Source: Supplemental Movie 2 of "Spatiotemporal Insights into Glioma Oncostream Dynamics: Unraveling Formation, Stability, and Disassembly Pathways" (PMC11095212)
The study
The authors culture GFP+ NPA mouse high-grade glioma cells (NRAS-G12V, p53 knockdown, ATRX knockdown; from a Sleeping Beauty tumour model) on laminin-coated glass-bottom dishes, film them by confocal time-lapse, track single cells, and test how seeding density, matrix and drugs affect their organisation and movement.

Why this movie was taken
It is the high-density condition (2 × 10^5 cells seeded) of a comparison with a low-density one (1 × 10^5 cells, a separate movie). No drug is added. Green is GFP carried by the tumour cells; there is no other marker. Single panel. Imaging began after 18 h of incubation and covers 24 h, with a 20X lens; the stated field is about 1190 × 1190 µm. The methods give 5 min intervals, but the file has 150 frames, so the time per frame is unsure (about 10 min if it spans all 24 h). No clock or scale bar is visible in the first and last frames.

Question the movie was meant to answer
At this seeding density, how are the cells shaped, arranged and moving relative to their neighbours, and does any of this change over time?

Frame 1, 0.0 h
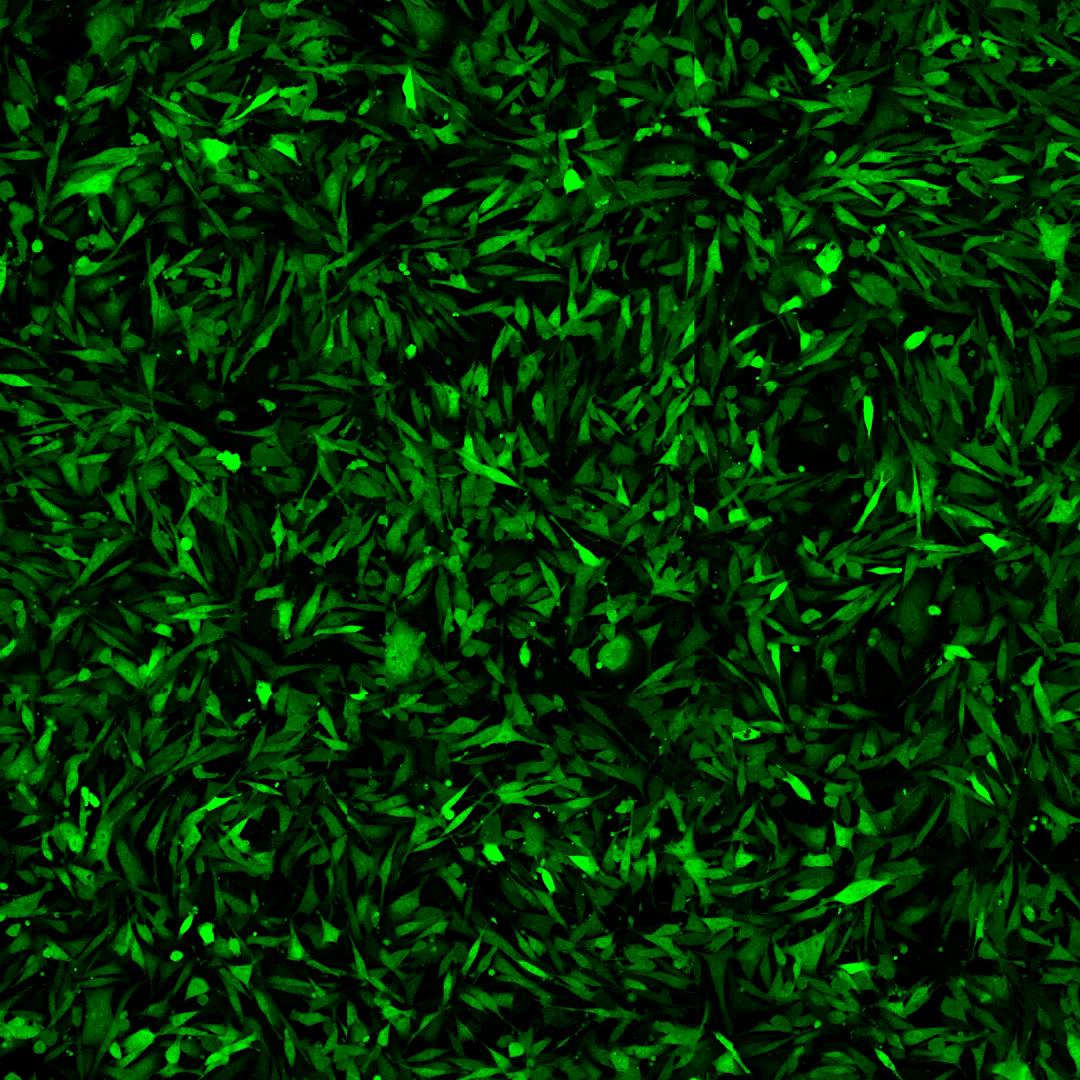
These are mouse glioma cells, driven by NRAS-G12V with p53 and ATRX knocked down, crawling on laminin. Such cells normally grip laminin through integrins, push out an actin-rich front and pull in the rear by myosin contraction. Because GFP fills the cytoplasm, it shows each cell's shape and position but not its adhesions, polarity or signalling. The experiment asks whether crowding makes neighbours line up and travel together, as streams or swirls, or leaves them moving individually.

After 18 h in culture the cells have attached, spread and formed a dense but not yet confluent layer: GFP covers roughly three quarters of the area, and the largest cell-poor gaps are about 90 µm across. Most are spindles, roughly 40–60 µm long, with tapered ends, mixed with broader polygonal cells. Neighbours lie parallel only in small patches; cell axes stay correlated over only about one cell length (roughly 35 µm), and no single axis spans the field. Elongated cells packed together can align simply by steric contact, so adhesion or signalling need not be invoked. Small, bright rounded cells are probably dividing or dying, while a few very large cells may be polyploid, plausible with p53 reduced; straight cuts through some cells are tile seams. Alignment gives an axis, not a heading, so this frame cannot show whether neighbours move together or pass in opposite directions.

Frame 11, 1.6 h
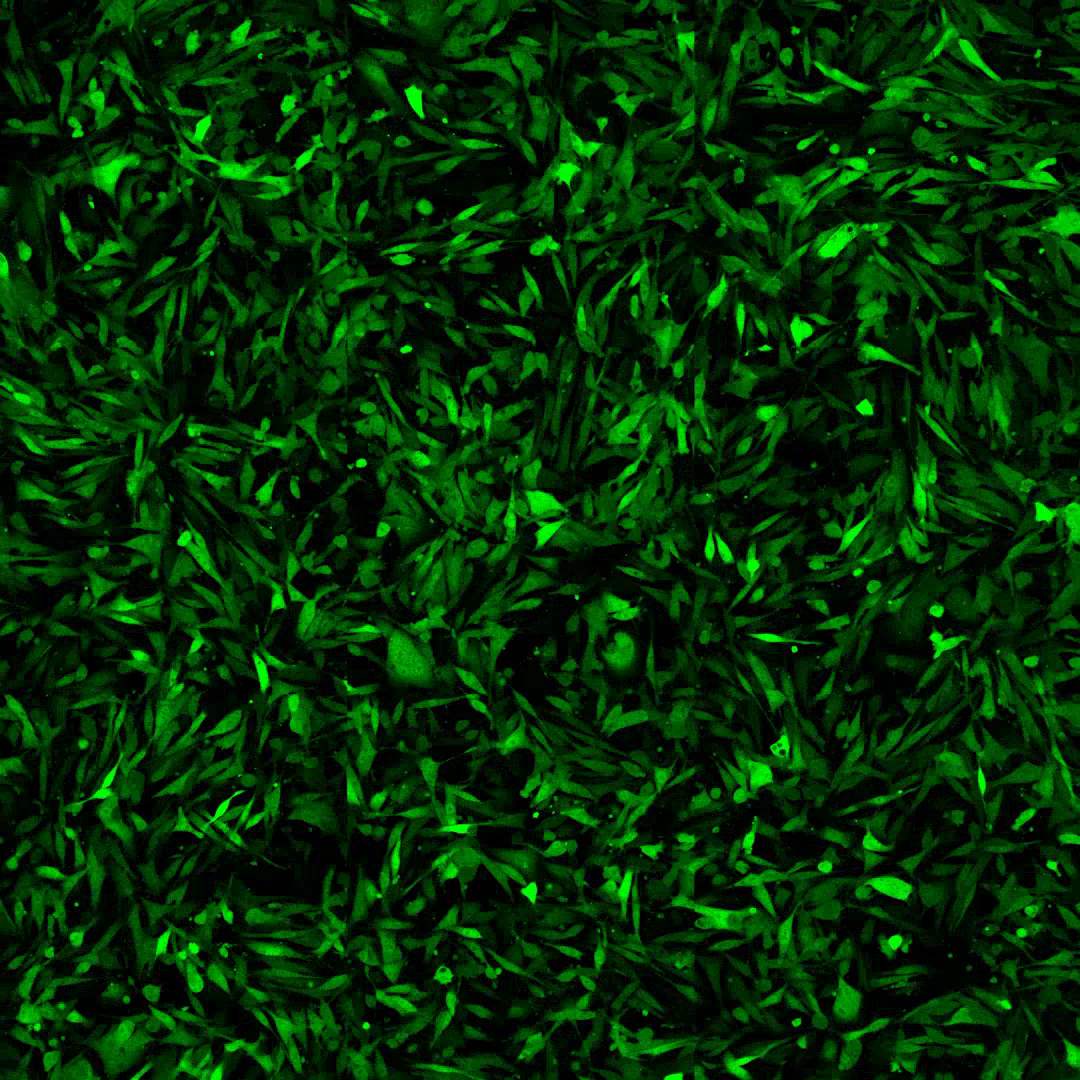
Crowding has not jammed these cells: within the layer, the spindles lengthen, shorten and exchange neighbours, probably by repeated front protrusion and rear contraction on laminin. Travel varies between cells. One bright polygonal cell shifts roughly 20 µm and becomes elongated, while a bright spindle beside a gap shortens into a compact cell with almost no net travel. The two very large cells near the centre stay put as smaller cells rearrange around them, so these movements are not stage drift. If the large cells are polyploid, extensive spreading and adhesion may anchor them, but GFP cannot show this.

Gaps partly fill in some places and open in others, as expected from redistribution rather than proliferation. Parallel patches outlast individual cell positions, including the steep central band. Two bright cells appear to approach each other and meet, so a shared axis need not mean a shared heading; no field-wide stream is evident.

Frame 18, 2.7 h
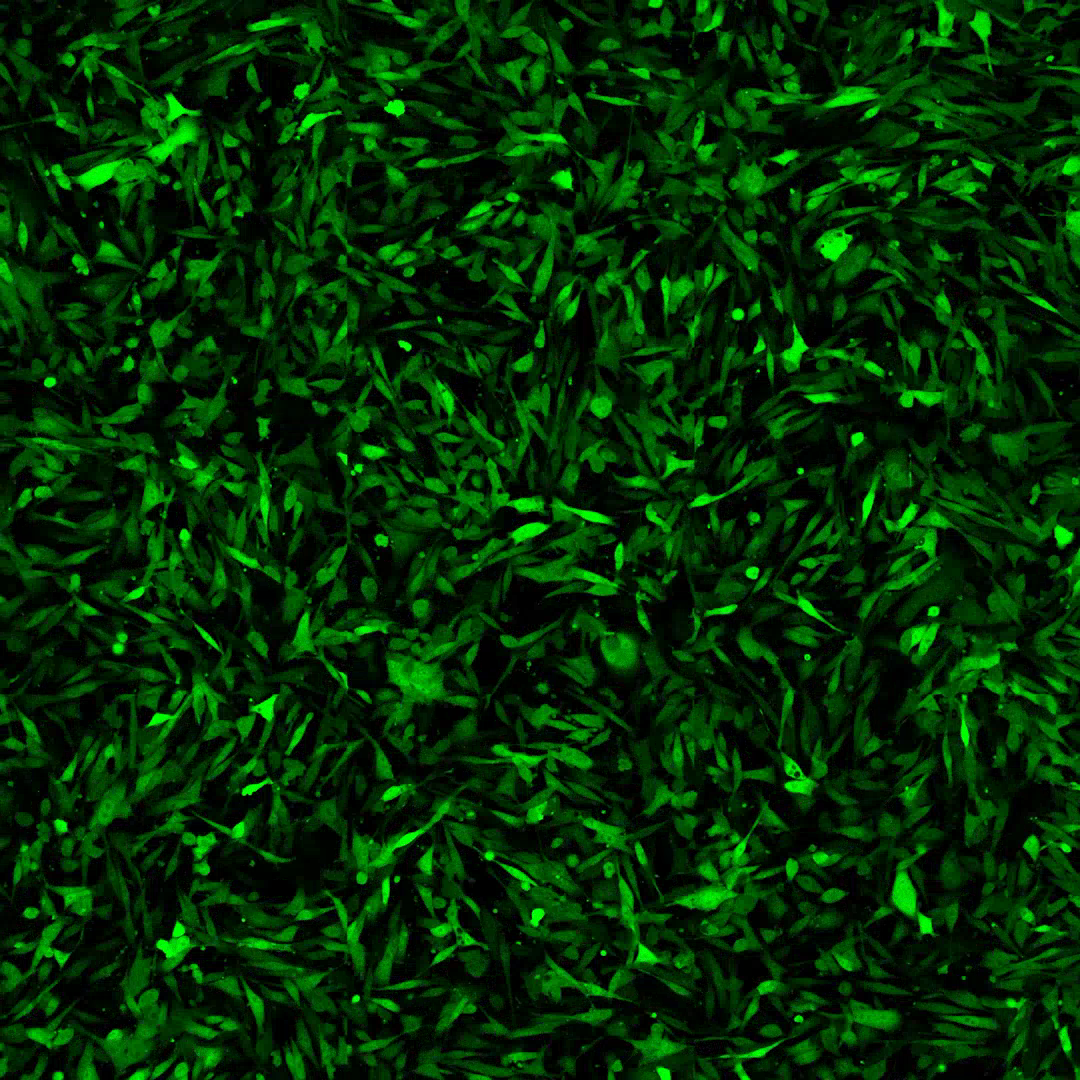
The glioma cells keep remodelling one by one, so the layer stays fluid and shows no clear shared heading. A bright polygonal cell beside a gap narrows into a long spindle, then becomes branched, yet moves only about 20 µm. Competing actin protrusions with intermittent rear release would explain this; p53 and ATRX loss need not be invoked. Another bright cell turns from lying nearly flat to steep in about an hour, so individual axes can change quickly even while patches such as the steep central band persist, though less neatly packed.

The two very large cells still hardly travel, but one loses its smooth outline, perhaps as neighbours crawl over or under it. Spindles extend into one of the larger gaps and partly close it, while others remain. A few newly rounded cells may be entering mitosis, but no daughter pair is visible, and death or detachment remains possible.

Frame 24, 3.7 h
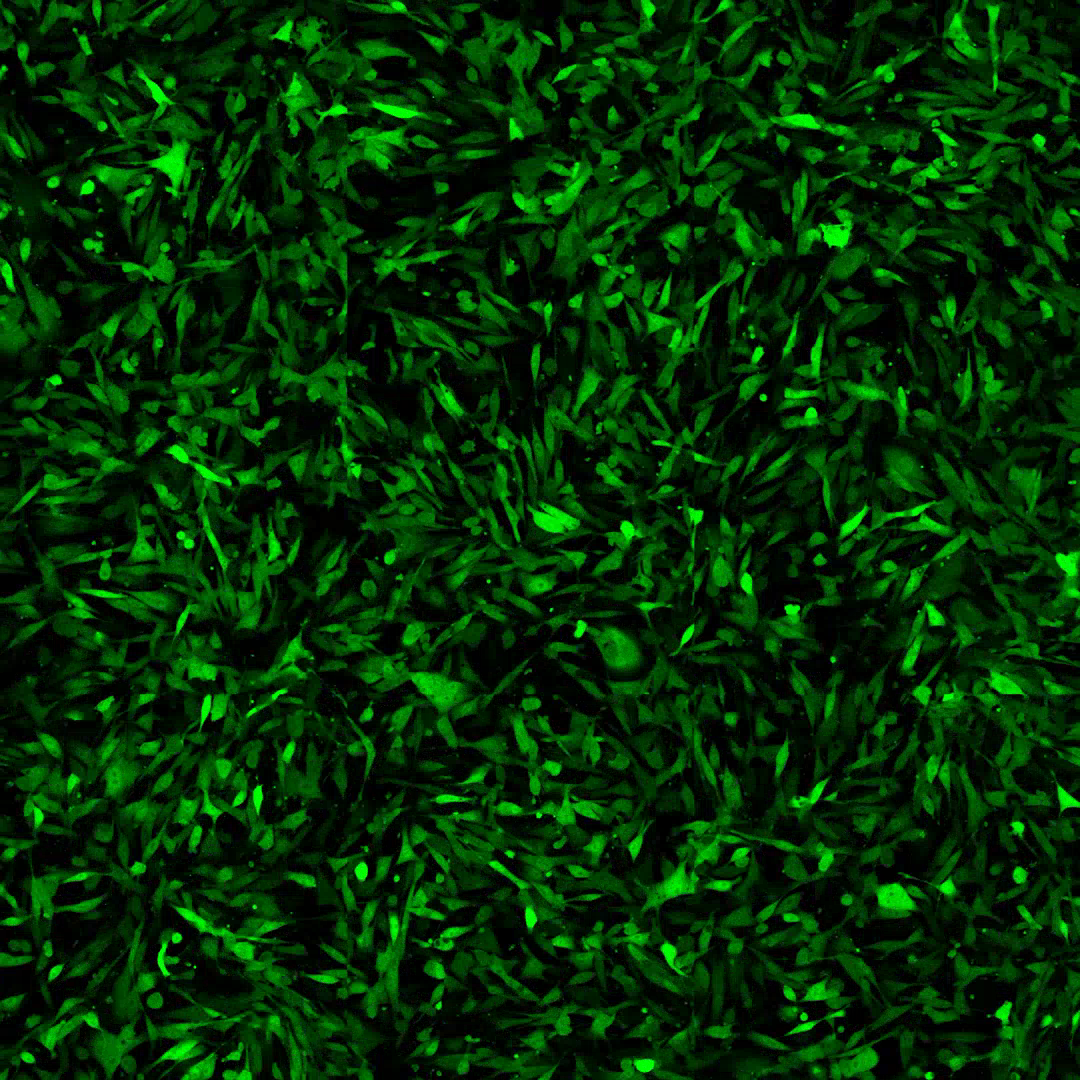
The cells keep repolarising faster than they travel, so the layer stays fluid without any visible common stream. A large bright cell swings from steep to nearly flat, then draws in to a compact shape with almost no net displacement. The branched cell beside a gap similarly resolves into one steep spindle, probably as one protrusion axis wins and the others retract.

Local order recovers even so: the loosened steep central band now includes a tidy comb of parallel spindles. At its base, two elongated bright cells shorten and come together into a compact mass, possibly cells side by side or overlapping. Mutual steric guidance could rebuild such a patch, since neighbours leave few other directions to extend.

One central giant cell holds its place, but the ragged one appears to retract into a smaller polygon and shift about 20–30 µm, unless a neighbour now covers it. The anchoring suggested earlier may therefore be reversible. Gaps close near the centre and open elsewhere, again consistent with redistribution.

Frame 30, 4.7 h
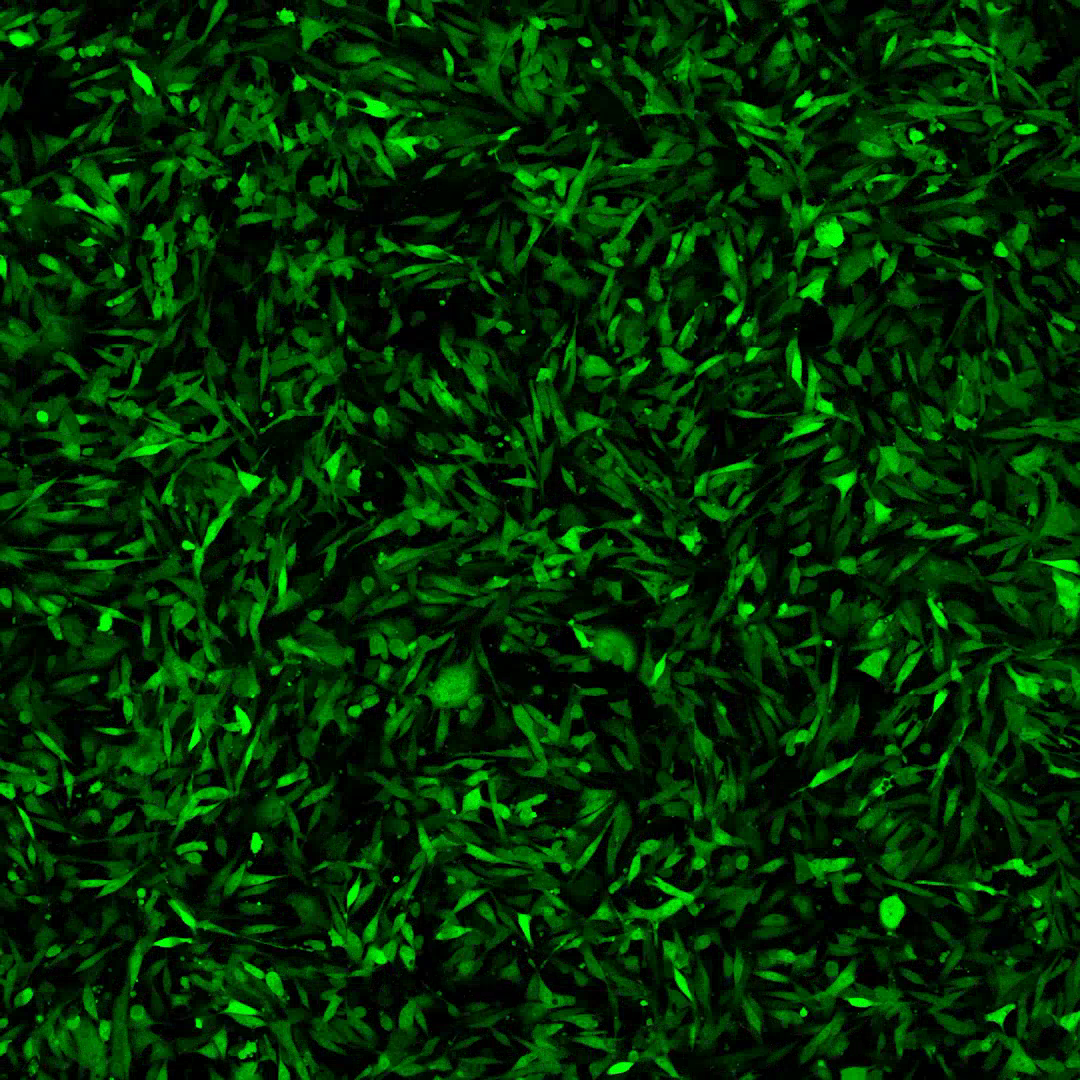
The layer remains fluid, and its free space opens and refills through local cell rearrangement. A gap below the central giant cells appears and largely refills within about half an hour, while one between them persists. A sharply bounded, roughly 40 µm void also appears between spindles; neighbours may have retracted or a cell detached, but a cell without GFP could look the same.

Two very bright polygonal cells draw in their corners and become rounder with little net travel. Reduced adhesion with cortical myosin contraction could do this, as in mitotic rounding, but neither divides here and a change of direction remains possible.

The ragged giant spreads again into a broad, rounded outline but does not go back to where it began: its body now lies about 65 µm from its site at 0 h, so it creeps slowly while it changes shape. Being fixed in place fits the right-hand giant better, which has moved only about 10 µm. Steep spindles persist in the central band although the tidy comb loosens, and no common stream emerges.

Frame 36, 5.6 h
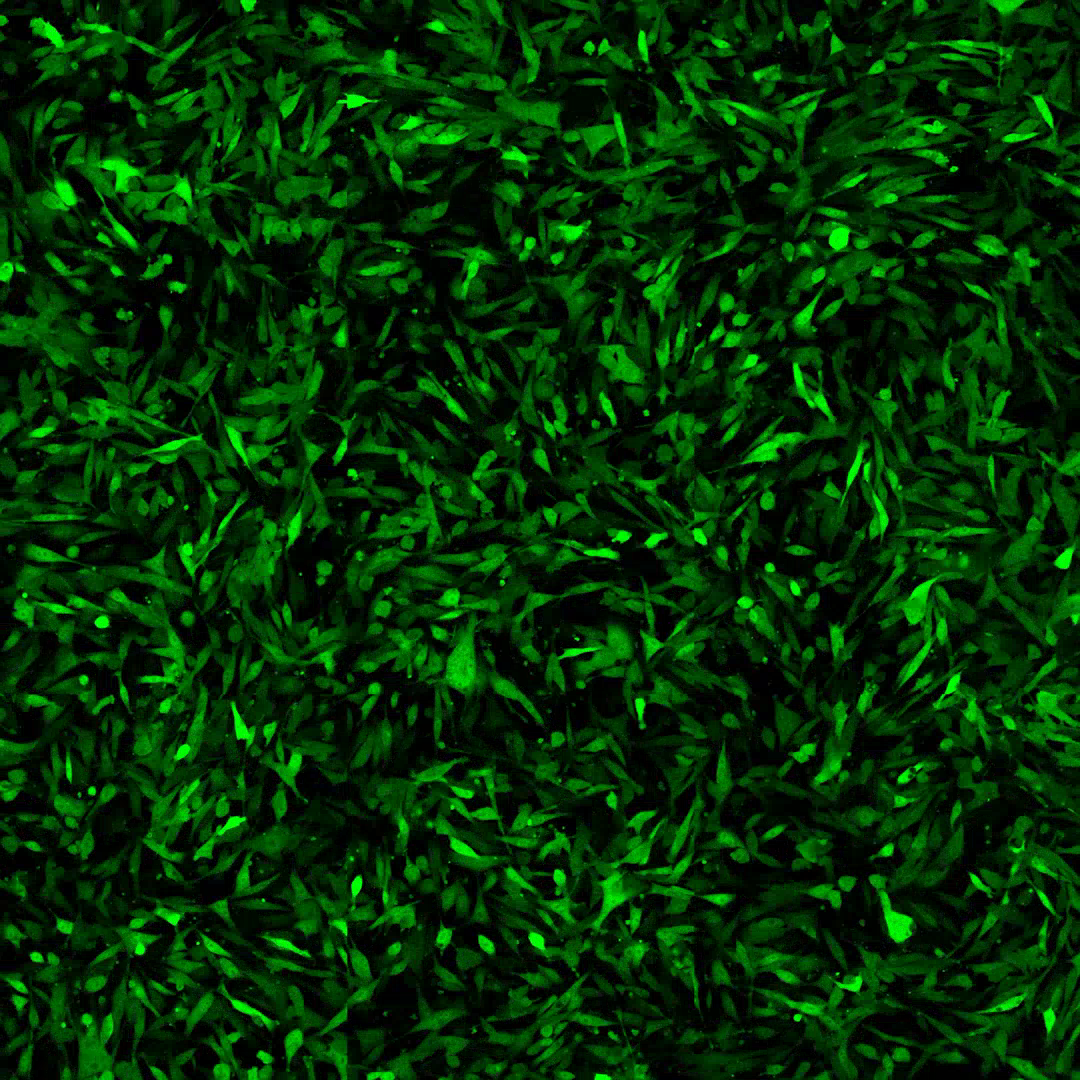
The glioma cells keep exchanging shape and space without a shared heading, and the two bright cells that had rounded turn out not to have divided. One, near a gap, pushes or leaves behind a tapering process during the last half hour while its body shifts only about 15 µm. The other spreads irregularly and then becomes compact again. This favours reversible changes in adhesion and contractility over mitotic rounding.

A triangular cell with competing corners likewise narrows into a steep spindle almost in place and joins similarly oriented neighbours. The central band is now less distinct, so local order is being lost in one patch as it builds in another; averaged over the field, alignment is no higher than at the start.

The sharply bounded void vanishes within about 10 min, which argues against a stationary GFP-negative cell, while a new gap opens above the central giants, bordered by curved spindles. The left giant tapers while its body creeps a further 30 µm or so; the right one becomes dim and poorly outlined, possibly overlapped or shifted in focus.

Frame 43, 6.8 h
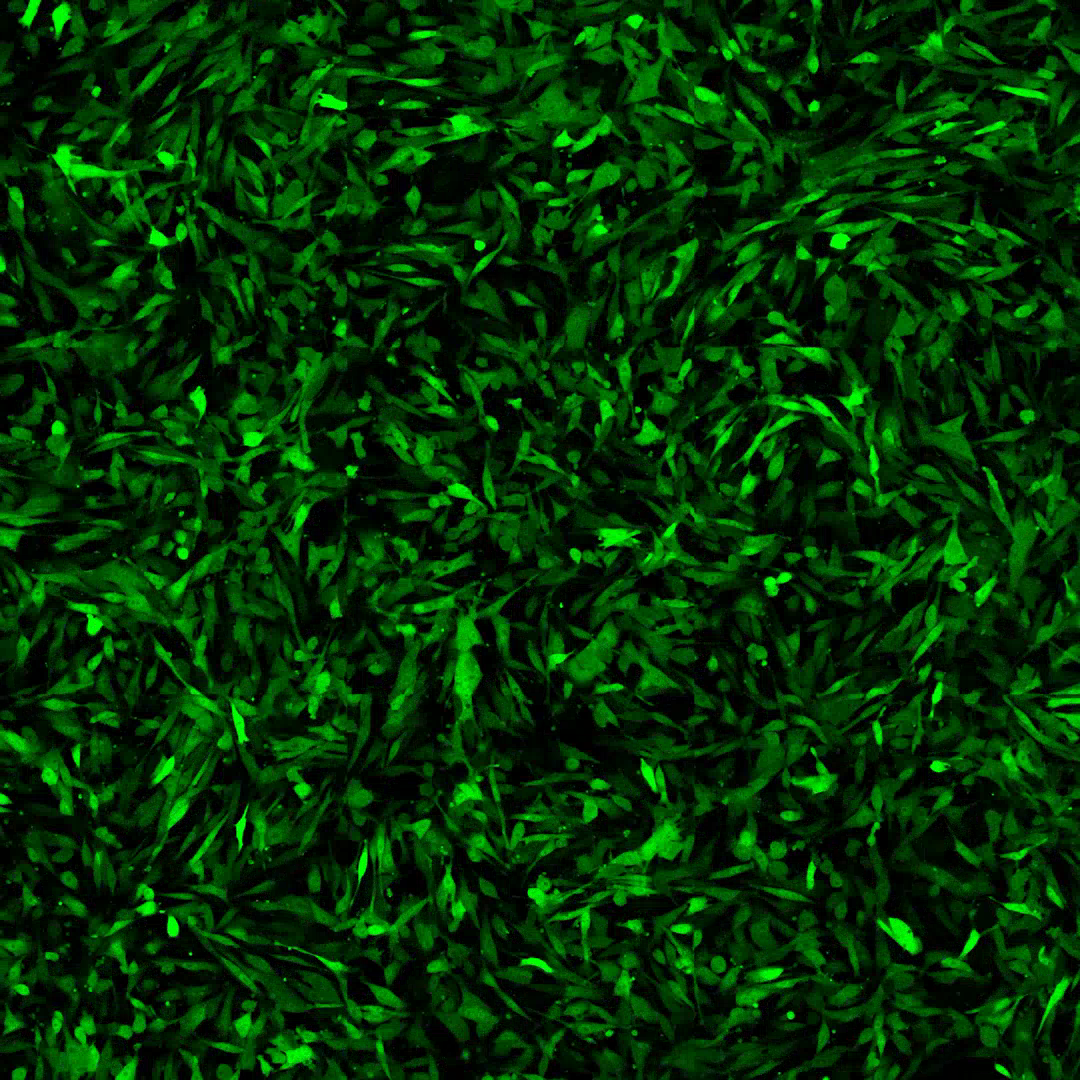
The glioma cells now build curved order in the upper right of the layer. Two bright spindles line up end to end within about 10–20 min, then bend into one continuous arch by about 6.1 h. Other spindles form partial arcs inside and outside it, giving nested bands roughly 150–200 µm across by 6.8 h. Steric guidance along a neighbour's flank could spread such curvature. The two spindles draw together rather than follow each other, and I see no sustained circulation, so this is curved alignment, not yet a proven swirl.

A compact bright cell just above the arch stays in place and undivided throughout, so the layer rearranges around it rather than drifting. Elsewhere, the bright cell with the tapering process becomes a plain oval and shifts only slightly, suggesting the process was retracted.

The gap above the giants mostly fills while space remains below them. The left giant narrows in place, and the right one reappears with a rounded outline, supporting temporary overlap or defocus over loss.

